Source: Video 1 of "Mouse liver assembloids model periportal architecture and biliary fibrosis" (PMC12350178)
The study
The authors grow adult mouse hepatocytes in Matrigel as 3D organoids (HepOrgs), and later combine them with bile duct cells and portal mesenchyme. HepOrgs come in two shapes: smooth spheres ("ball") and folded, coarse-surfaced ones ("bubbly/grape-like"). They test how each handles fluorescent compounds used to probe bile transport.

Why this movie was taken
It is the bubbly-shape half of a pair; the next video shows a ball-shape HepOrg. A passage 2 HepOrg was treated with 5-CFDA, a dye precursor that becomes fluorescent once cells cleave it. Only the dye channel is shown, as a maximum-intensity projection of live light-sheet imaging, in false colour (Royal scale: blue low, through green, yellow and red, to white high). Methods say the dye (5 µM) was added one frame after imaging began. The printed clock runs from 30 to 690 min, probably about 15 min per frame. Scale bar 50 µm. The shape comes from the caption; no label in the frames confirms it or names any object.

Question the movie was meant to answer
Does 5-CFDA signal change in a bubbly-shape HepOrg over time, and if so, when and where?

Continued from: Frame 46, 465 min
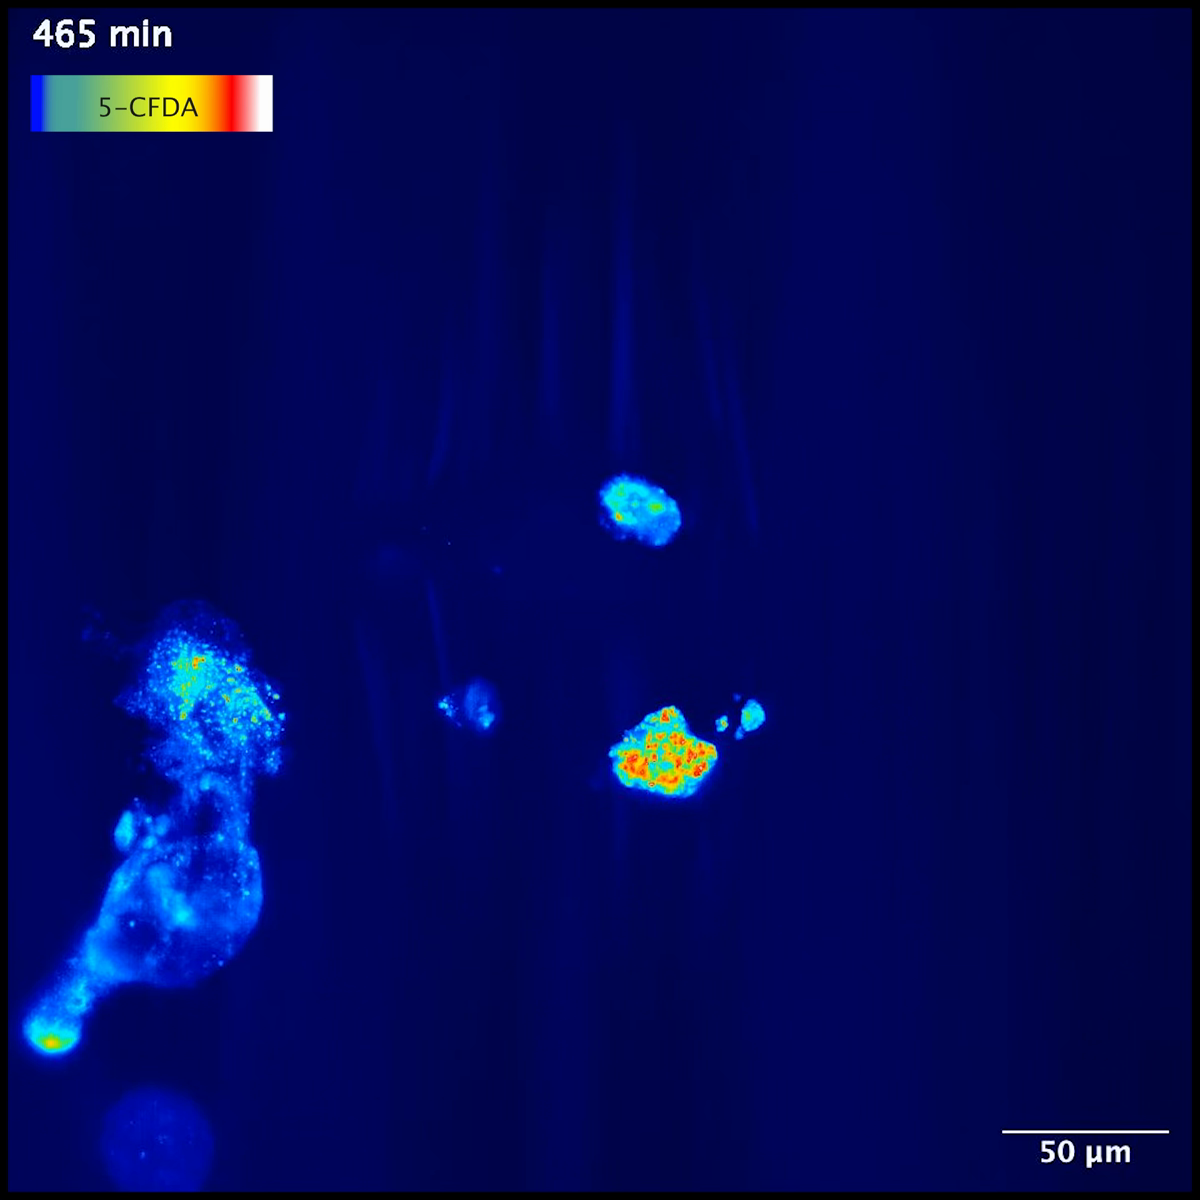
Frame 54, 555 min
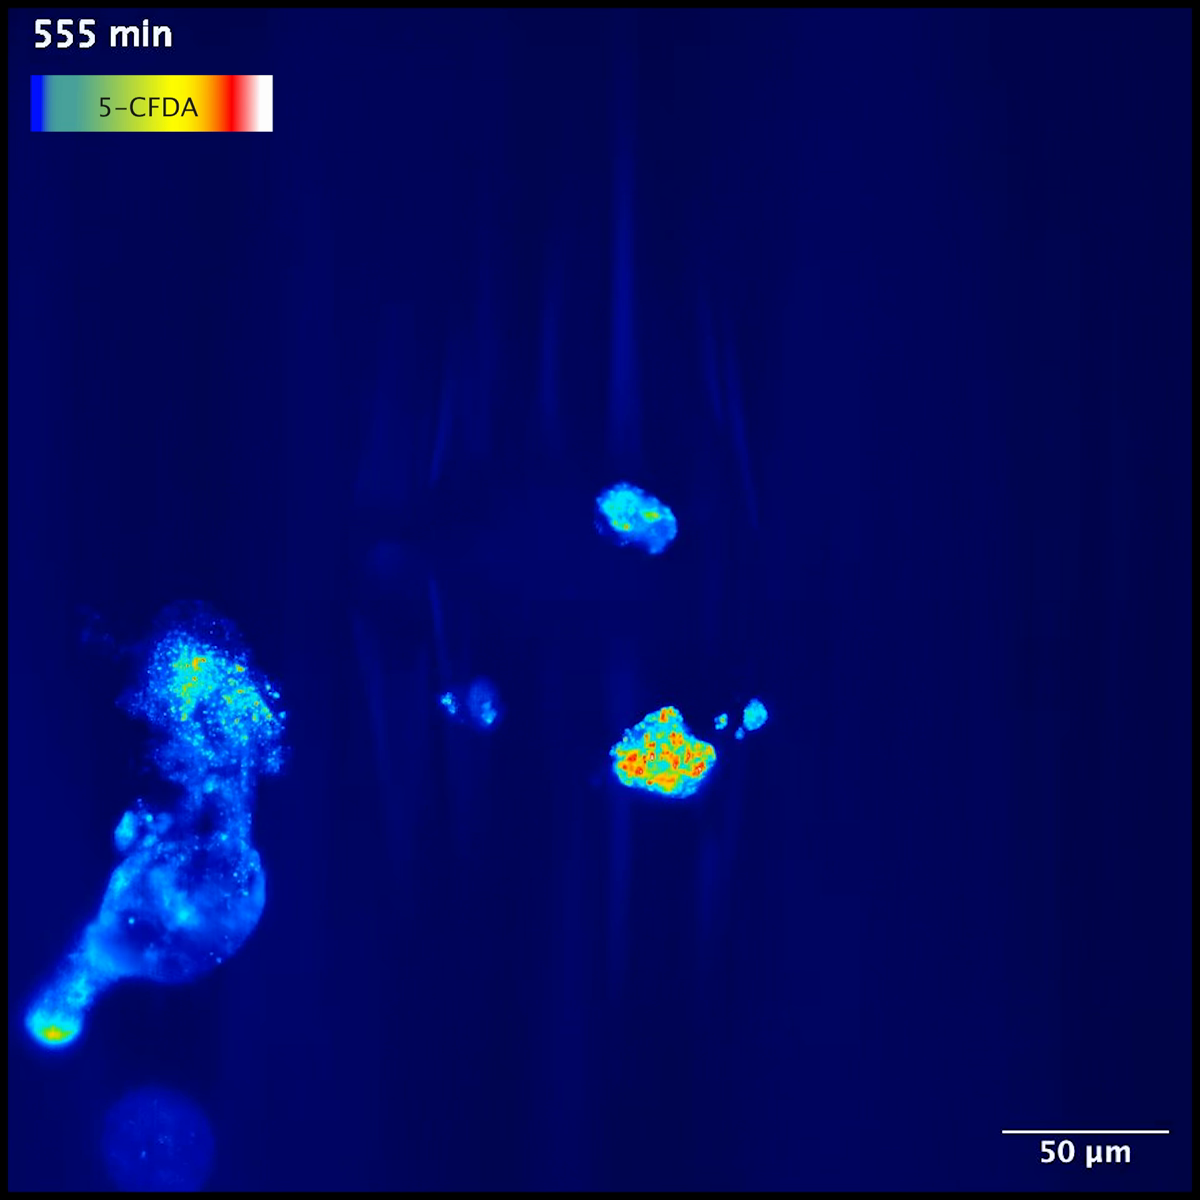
The organoid's lower granular patch is now clearly losing carboxyfluorescein alongside the upper one, so neither large sink shows any net filling. In the lower patch the moderately bright material around the grains fades first, leaving the hottest grains more separate within an almost unchanged outline. That suggests a mix of weakly and tightly held product, perhaps loose dye leaking out around vesicles or bound material, and it argues further against one open, mixed lumen. Bleaching of these brightest sites could add to the decline.

The upper patch dims slightly throughout, a little more on the side facing the lower patch, and shifts a further 2–3 µm toward it, while the lower patch stays in place. Local settling or contraction could explain this, and a change in its depth or orientation could account for some of the dimming.

The emptied lobes and dark middle still gain no signal, so the lost product does not visibly collect elsewhere in the organoid. The neighbouring body's granular end is now nearly level, so its long accumulation is probably approaching balance, too. Its tapered tip pulls back about another 2 µm toward the main body, so the slow reshaping continues.

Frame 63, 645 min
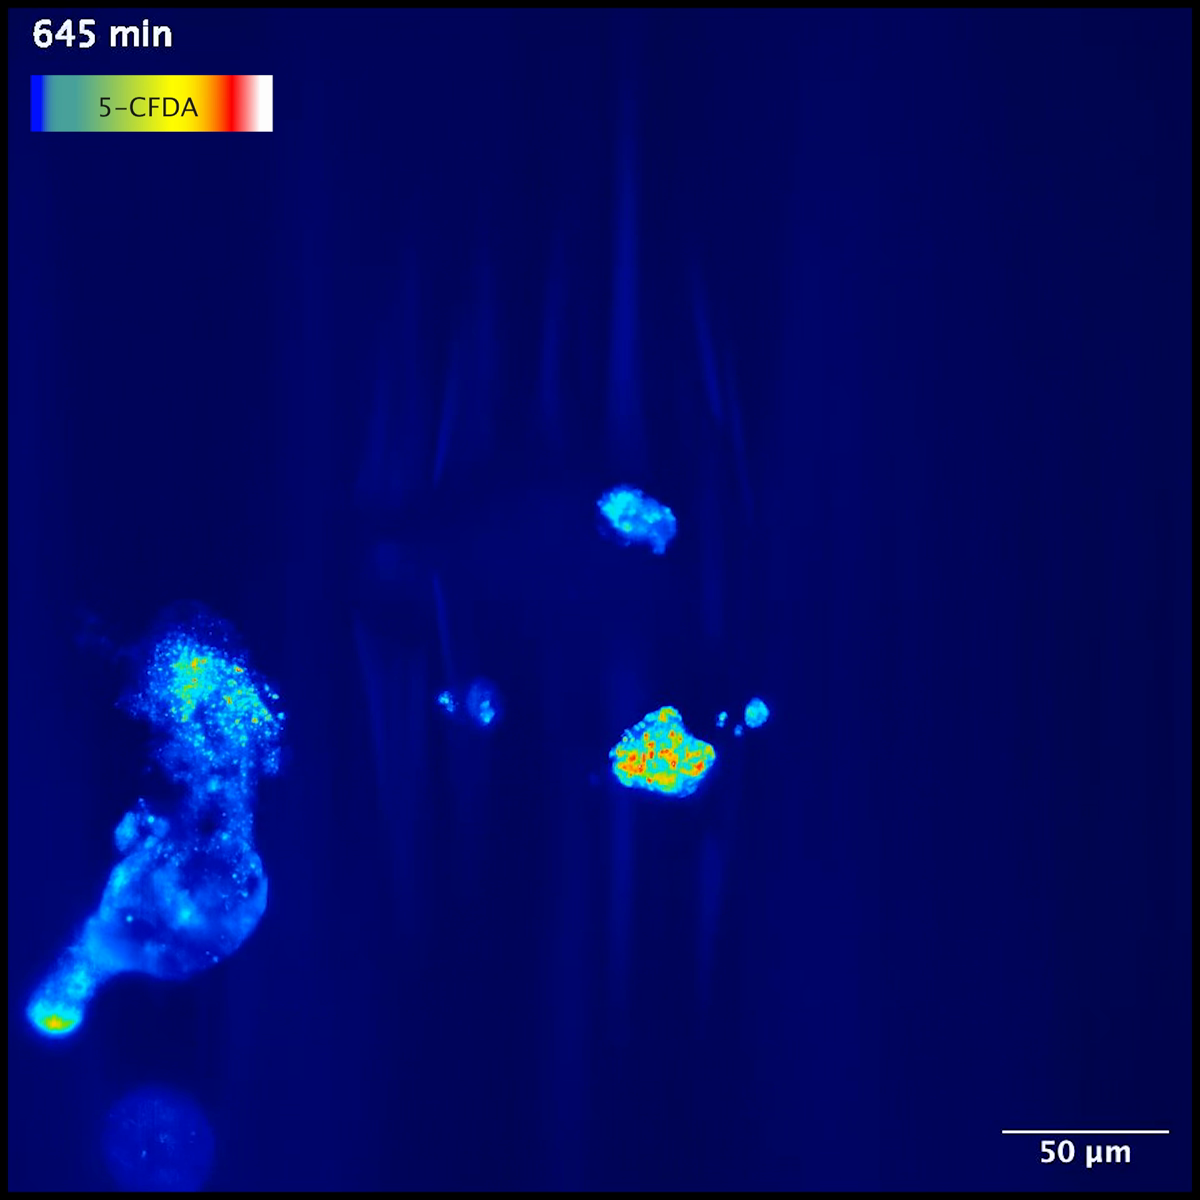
The organoid goes on slowly losing carboxyfluorescein from both large granular patches, and no new site takes the product up. The upper patch fades further, its last hotter points dropping to the level of the material around them, while the lower patch loses some of its hottest signal but remains the brightest structure in the organoid. Both keep their outlines and grainy texture, so the decline looks like gradual leakage or bleaching within many small compartments rather than the sudden emptying of one lumen. The lobes and dark middle stay empty, giving no sign of renewed uptake or central export.

The neighbouring body's granular end holds nearly level, which weakens uniform bleaching as the sole cause of the patches' decline, although continued dye trapping could offset bleaching there. Its tapered tip retracts about 3 µm toward the main body while the dim round body stays put. That continues its slow reshaping, either by active contraction or passive relaxation, and does not establish that its cells are alive.

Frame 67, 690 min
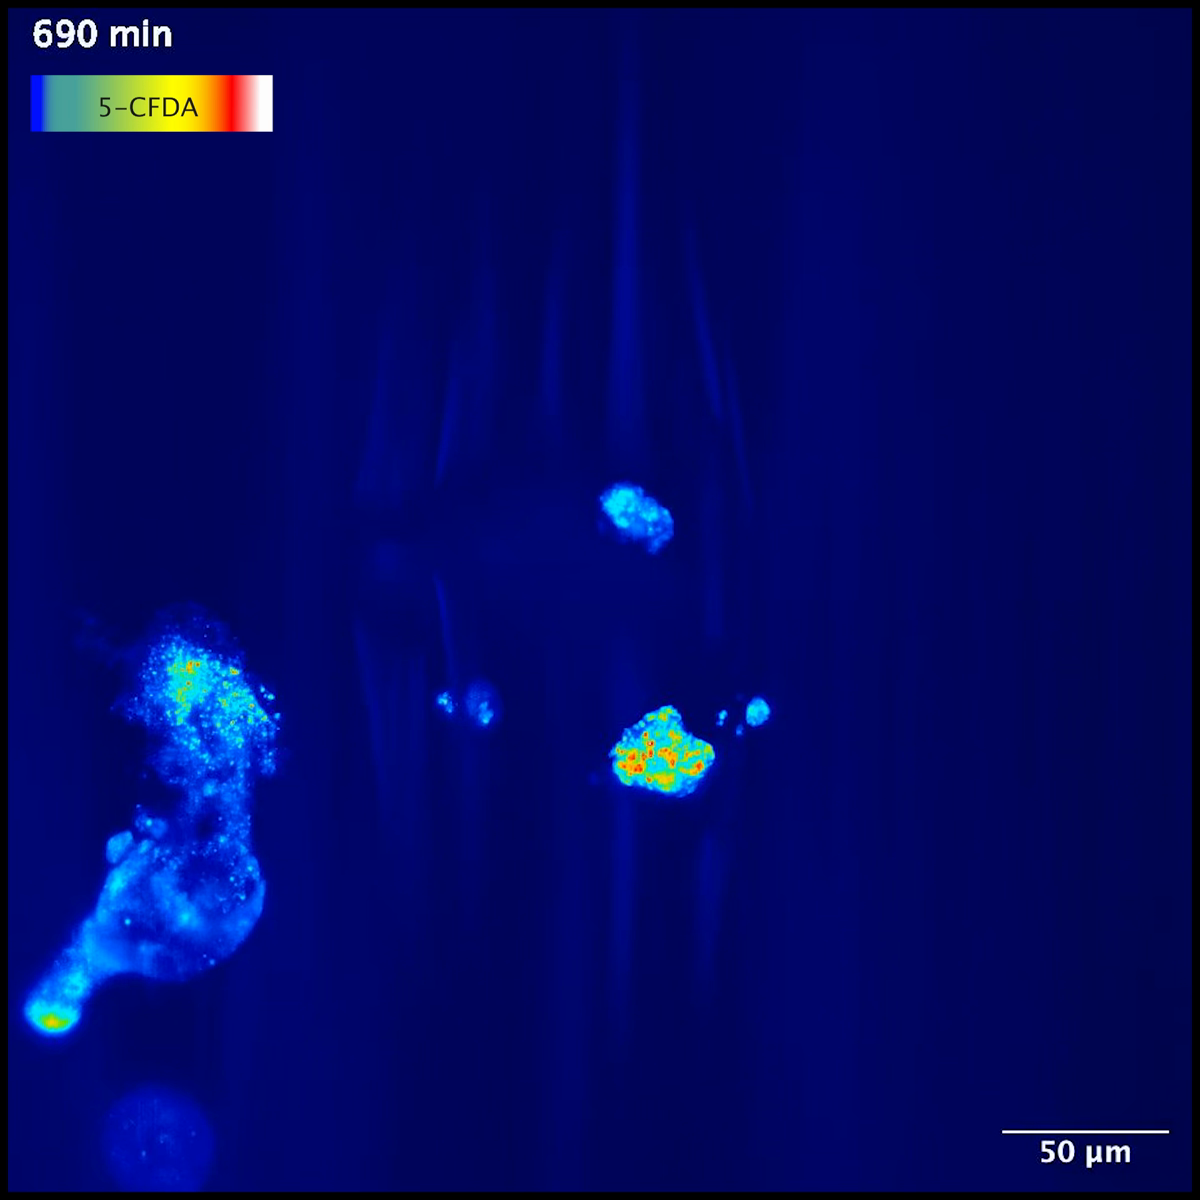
The organoid ends the recording still slowly losing carboxyfluorescein from both granular patches. The upper one dims slightly further across its whole area and shifts about 1 µm back from the lower patch, while the lower one keeps its grains and outline with only marginal loss. The smooth lobes stay empty and no new site fills.

Over the whole movie, signal therefore rises and clears early in the lobes, but persists for hours in a few compact sites. Active export, leakage from injured cells and trapping in vesicles or cell remnants all remain possible; this channel alone shows no canaliculus or shared lumen collecting the product.

The neighbouring body keeps its granular signal but still reshapes: a bleb-like lobe at its neck slides about 5 µm toward the swollen part, separating from the small specks beside it. The rest shifts only 1–2 µm, so this is a local rearrangement, perhaps cell movement or passive detachment. The tip's earlier retraction does not continue.

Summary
Hepatocytes take up the membrane-permeant precursor 5-CFDA and cleave it to charged carboxyfluorescein, which then leaves through transporters or leaks, or stays trapped. Signal therefore reports the balance of entry, cleavage, loss and retention. In this organoid, dark before dye, the balance differed by place. Smooth lobes around a dark middle filled evenly from 15 min, peaked at about 60 min, then faded to background by about 240–255 min and did not refill. Granular patches on the lower and upper lobes instead gained product steeply through 195 min. The lower kept gaining more slowly to a peak near 375 min and then declined slowly; the upper levelled off by about 285 min and declined from about 375 min, shrinking and shifting a few micrometres. Three small spots beside the compartment that led early on were lost between 285 and about 420 min, two of them together. A separate neighbouring body accumulated product until about 465 min and held much of it to 690 min. Export, leakage and trapping could each contribute; no canalicular network or central lumen visibly collected product.

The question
Yes, signal changes, and it does so differently across the organoid. Smooth lobes rise early and empty by about 255 min (compare 30, 60, 195 and 375 min), while two compact granular patches fill mainly by 195 min and retain product for hours. By 690 min the upper has dimmed strongly and the lower only modestly. In the paired movie, a ball-shaped HepOrg gains only a dim signal over hours, with no early peak and clearance; the authors' caption says that ball-shaped HepOrgs cannot metabolize 5-CFDA. Fast cleavage followed by clearance is therefore the main contrast. A bright body outside that organoid retains dye strongly, so long retention by itself is not evidence of bile transport. The movie answers when and where clearly for these structures, but the biological question only partly: it has no membrane, transporter or viability marker, so the lobes could be cytoplasm or lumens, and their loss cannot be called bile transport. Each shape is shown by one example.

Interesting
1. One compartment lights up first, outshines its neighbours at 15–60 min, then empties like them. Its cells may differ in uptake, esterase activity or export, or its thickness may differ. The difference is clear; its cause is uncertain. Membrane and MRP2 labelling with volumetric measurements, plus an MRP inhibitor, could separate these.

2. The patches keep their grainy texture for hours while the lobes around them empty. In the paper's CMFDA movie of a bubbly HepOrg, product instead sits in thin, branching lines and small pools that fill and empty within an hour or two, so these patches do not resemble those sites. Bound product or many small compartments fit better, perhaps vesicles or shed dying cells; tightly folded apical pockets are less likely. I am fairly confident against one open, mixed lumen, but not about identity. A death dye, ZO-1 and lysosome labels, and photobleaching recovery would test it.

3. Of three bright spots on the leading compartment's inward edge, two, including the largest, vanish together between 285 and 300 min, and the third fades until about 420 min, while both patches persist. Small sealed pockets or blebs might open or detach, though local movement out of the volume is possible. My confidence is low. Faster imaging with a membrane reporter and a non-cleaved volume marker could distinguish release from movement.

